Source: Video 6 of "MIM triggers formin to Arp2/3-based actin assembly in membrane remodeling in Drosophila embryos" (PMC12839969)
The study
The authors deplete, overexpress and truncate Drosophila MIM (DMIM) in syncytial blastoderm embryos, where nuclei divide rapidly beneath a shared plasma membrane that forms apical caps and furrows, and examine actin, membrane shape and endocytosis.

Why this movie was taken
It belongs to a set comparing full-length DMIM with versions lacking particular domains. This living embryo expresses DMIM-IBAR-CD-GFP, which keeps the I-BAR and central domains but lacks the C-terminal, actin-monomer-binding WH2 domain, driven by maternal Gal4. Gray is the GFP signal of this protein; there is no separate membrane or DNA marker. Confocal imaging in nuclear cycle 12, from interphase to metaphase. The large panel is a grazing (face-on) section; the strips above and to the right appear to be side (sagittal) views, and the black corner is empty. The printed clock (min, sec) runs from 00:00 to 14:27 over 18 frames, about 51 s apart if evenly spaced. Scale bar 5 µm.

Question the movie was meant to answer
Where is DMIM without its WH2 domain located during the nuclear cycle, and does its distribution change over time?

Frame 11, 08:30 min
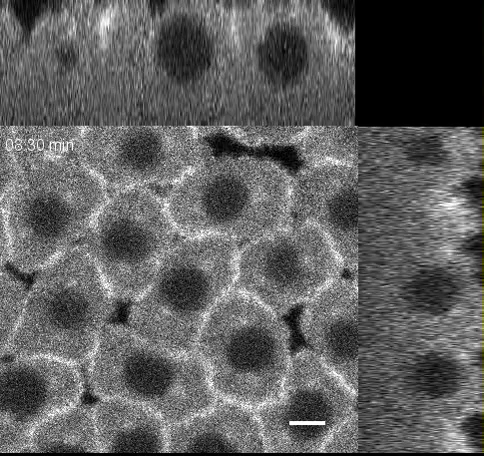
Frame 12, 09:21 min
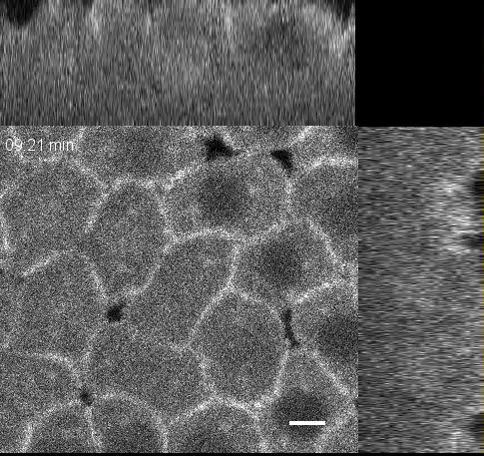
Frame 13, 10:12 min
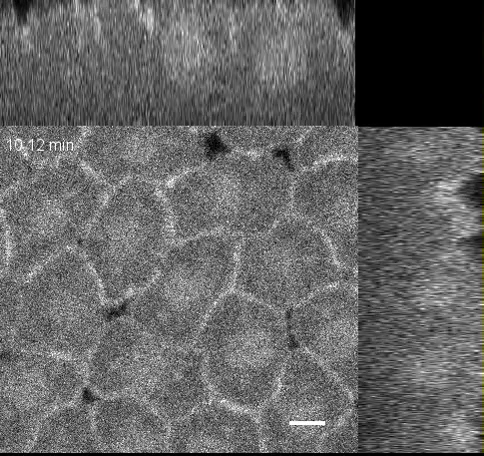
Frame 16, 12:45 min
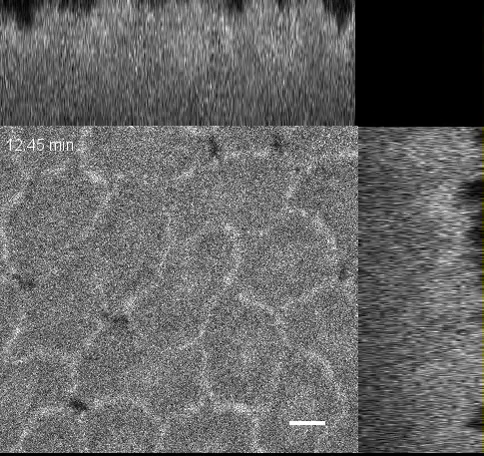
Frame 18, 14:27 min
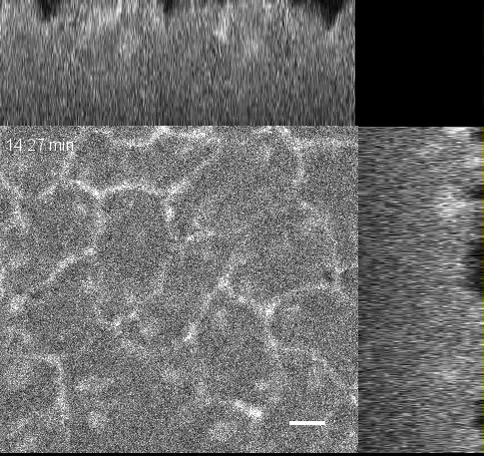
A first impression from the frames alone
Border label dims through mitosis without WH2, then returns within one interval. Frames show strong borders at 08:30, thinner ones at 09:21, progressive dimming and breakage to a minimum near 12:45, then a bright, almost continuous network at 13:36. Slow loss followed by recovery within about 51 s looks more like switchable membrane binding than bleaching or synthesis. Inference: a mitotic input, such as phosphorylation of the I-BAR or central domain, or a phosphoinositide change, lowers affinity and is reversed near mitotic exit. WH2 would then not be needed for the cycle itself, only perhaps for its depth. Fewer gaps face-on at 13:36 allow a focus change to contribute.

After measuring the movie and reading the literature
Truncated MIM partly leaves membrane during mitosis
In one embryo, a version of the membrane-bending protein MIM that lacks its actin-monomer-binding tail still partly leaves the cell borders when the nuclei enter mitosis, as the authors already plot, while its apparent sudden return is partial and coincides with a small change of tissue height.

In syncytial fly embryos MIM sits on the furrow membrane in interphase and leaves it in mitosis. This movie asks whether MIM without its C-terminal WH2 domain still leaves. The first reader saw slow dimming, then a sudden return, and proposed a mitotic switch.

Two limits come first. This is one embryo with no membrane marker or full stack, so the decisive controls cannot be run; and a depth average from the side strips is too noisy to settle the dip and did not confirm the return.

The face-plane dimming is real. Between 08:30 and 12:45, 27 of 28 matched borders fall, and 20 of 23 in an independent re-tracing. It is not slow: about half the borders are down at 09:21, as nuclei fill in, and 19 of 21 by 10:12. Some label remains above the tracing floor. Cytosol does not decline overall, so bleaching is not the cause, and two frames with matching apical profiles still differ.

Sister movies suggest that binding, not membrane, is lost. In v3 the membrane label rises at borders where full-length DMIM falls. I-BAR alone shows no consistent fall for four frames after envelope breakdown (6 of 17 to 10 of 17 borders down), against 19 of 21 or more with the central domain attached. But I-BAR alone dims later, each construct is one embryo, and expression differs.

The return is weaker than described. From 12:45 to 13:36, 25 of 28 borders rise, regaining 44% of the loss; in the next frame 19 of 24 fall. Meanwhile the apical surface rises three to five pixel rows under a fixed slice. Full-length DMIM also seems to reappear in the last frame of v4, but its traced value does not exceed the floor. Re-recruitment and tissue height are about equally likely. A 51-second switch, phosphorylation and lipid change are untested, though tGPH in other embryos argues against PIP3 loss.

The paper already reports the dimming: levels 'reduced slightly', significant in Fig. 3J, while I-BAR alone is not. A reviewer raised the same doubt about WH2. The authors treat the two truncations as similar, and their direct metaphase comparison is not significant. The late rise is not shown. Dynamin and clathrin leave the furrow similarly.

Verdict: an already plotted decrease, plus a partial, height-sensitive rise in one embryo. Worth testing is whether the central domain speeds release, with matched expression in the dmim mutant.

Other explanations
1. Focus or furrow geometry makes the dip: about 10-15%. Against: f11 and f15 match in apical profile but differ in ratio; membrane label rises at this phase in other embryos. For: strip depth average is noisy and f11 is not above f15.
2. Focus or tissue height makes the return: about 45% as sole cause.
3. Bleaching: rejected; cytosol does not fall overall.
4. Dilution by GFP-poor nucleoplasm: cytosol drops about 10% at f12 and recovers by f14, while border excess falls from 47 to 25. Minor.
5. Loss of PIP3: disfavoured, since tGPH stays or rises at borders in 2 of 2 movies, other embryos. Other lipids untested.
6. Phosphorylation of I-BAR or CD: compatible, untested; analogy only from IRSp53.
7. Change in Rac-GTP or protrusions: compatible; the paper reports that DMIM needs Rac1. Untested here.
8. Endogenous DMIM pairing with IBAR-CD and carrying it off: untested; the passages I read do not say that this movie is in a dmim mutant. I-BAR alone, which should pair too, stays longer, but its expression may differ.

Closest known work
Nearest: PMC12839969 (source, opened): same construct and same metaphase decrease, plotted; left over are the fast timing after envelope breakdown and the uncertain late rise. PMC4359736 (opened): dynamin and clathrin leave furrow membrane at metaphase in the same kind of embryo; same behaviour, different proteins. PMC6351565 (opened): phosphorylation and 14-3-3 block IRSp53 membrane binding; related protein, not MIM, not mitosis. PMC11615175 (opened): MTSS1 review; phosphorylation passages found concern degradation and other targets. PMC6411742 (abstract only): predicts phosphorylation sites in MIM.

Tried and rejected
Oriented ridge filter: same dip, but interphase values are contaminated by nuclei and gaps. Percentile surface row: saturated at 0, replaced by mean profiles. Top-hat metric: floor about 1.5 in v4. Surrogate floor on re-tracing: inflated in interphase by nuclei and in v4 exceeds the visible interphase signal, so v4 is judged by eye. Depth average of strips: too few border pixels; did not confirm the return. Bleaching, dilution and PIP3 loss rejected as main causes. Searches, open papers only, found no report of MIM returning at mitotic exit.

